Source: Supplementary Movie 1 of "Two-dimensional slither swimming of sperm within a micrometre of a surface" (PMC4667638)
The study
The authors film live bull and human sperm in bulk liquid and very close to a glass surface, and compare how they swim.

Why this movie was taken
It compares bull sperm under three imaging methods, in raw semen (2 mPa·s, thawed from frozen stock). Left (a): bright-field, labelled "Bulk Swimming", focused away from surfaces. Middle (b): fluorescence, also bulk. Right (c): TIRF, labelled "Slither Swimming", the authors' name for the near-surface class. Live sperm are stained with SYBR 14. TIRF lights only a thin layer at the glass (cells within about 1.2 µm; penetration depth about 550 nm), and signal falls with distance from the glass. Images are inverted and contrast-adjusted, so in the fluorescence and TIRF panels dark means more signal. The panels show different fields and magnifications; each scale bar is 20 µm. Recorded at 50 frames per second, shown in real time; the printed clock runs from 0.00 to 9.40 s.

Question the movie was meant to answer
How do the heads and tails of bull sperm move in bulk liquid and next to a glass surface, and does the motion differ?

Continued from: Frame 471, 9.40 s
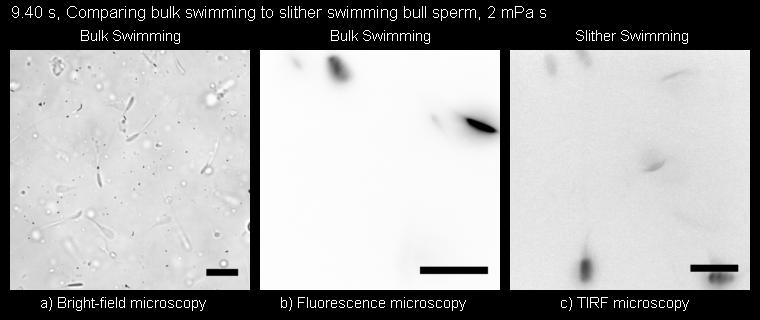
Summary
A bull sperm swims by bending its flagellum, and drag on its flat head turns each beat into head swing as well as thrust. The movie shows this in two settings. In bulk bright-field, heads alternated between thin dark rods (edge-on) and pale paddles (face-on) about every 0.13 s (0.10-0.15 s between cells) as they swam, some for well over ten repeats (one from 0.1 to 2.0 s). This fits rolling at roughly 3.5-5 turns per second. In bulk fluorescence, heads crossed at about 65-120 µm/s and switched between spindles, broad ovals and blurs (clearest 4.56-5.78 s). Neighbours changed at different moments, so each cell's own beat drove it. Cycles near 0.1 s match the bright-field rolls; those at 0.04-0.06 s were too fast and probably added rocking or depth change.

Within about a micrometre of the glass, sperm advanced mostly at 25-70 µm/s with broad, flat-lying heads. Heads yawed by tens of degrees as tails curved along the wall, the clearest swings taking about 0.3 s. A few tilted (one edge-on at 0.5-2.4 s; narrowing near 8.7 s). Meeting sperm passed one another and swam on (5.98 s; 8.14-9.32 s). One wedge-shaped head stayed stuck throughout.

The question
The motion differs. Bulk heads turn repeatedly between edge-on and face-on; regular repetition makes rolling the best reading, although the two faces look alike, so turning direction, or a switch in it, cannot be read. Near-surface heads keep a flat face toward the glass and swing mainly in-plane, ahead of curved tails; followed frame by frame through the movie, swimming heads show no such alternation. Tails are seen only in part: TIRF shows stretches up to about 30 µm in the lit layer, and bright-field shows some behind rolling heads. TIRF also selects cells near the glass. Speeds cannot be compared fairly: bright-field bulk cells that could be followed netted only about 15-45 µm/s, well below the fluorescent ones. Whether the wall causes the change is untested, since no cell is followed from bulk to surface.

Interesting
First, near-wall sperm pass in side-by-side contact without flipping off, though one slowed to about 20 µm/s and then recovered to 50 µm/s (9.32 s). Shared drag or touching membranes could explain this. The passing is clear; the cause is a guess. Test by varying cell density and tracking speed against separation.

Second, one near-wall head stood edge-on and crept at under about 15 µm/s for well over a second, then lay flat and swam off at 30-60 µm/s (2.00-2.7 s). Lying flat may free the tail to beat along the wall, or a stronger beat may have laid the head down. The sequence is clear, the cause is not. Test with multi-angle TIRF plus a tail dye.

Third, some heads gain signal sharply as their tails appear (5.66, 8.14 s). Head and tail may settle closer to the glass together. Confidence is low to moderate, because illumination is uneven and overlapping signals add. Test with flat-field-corrected TIRF and a membrane dye.

Fourth, one near-wall head stayed within about 2 µm for over a second while yawing, then crept about 8 µm (6.96-8.14 s), unlike the wedge head. It may have been weakly and reversibly attached. Confidence is moderate for the stall, low for adhesion. Test by comparing bare with passivated glass and imaging the tail beat during stalls.

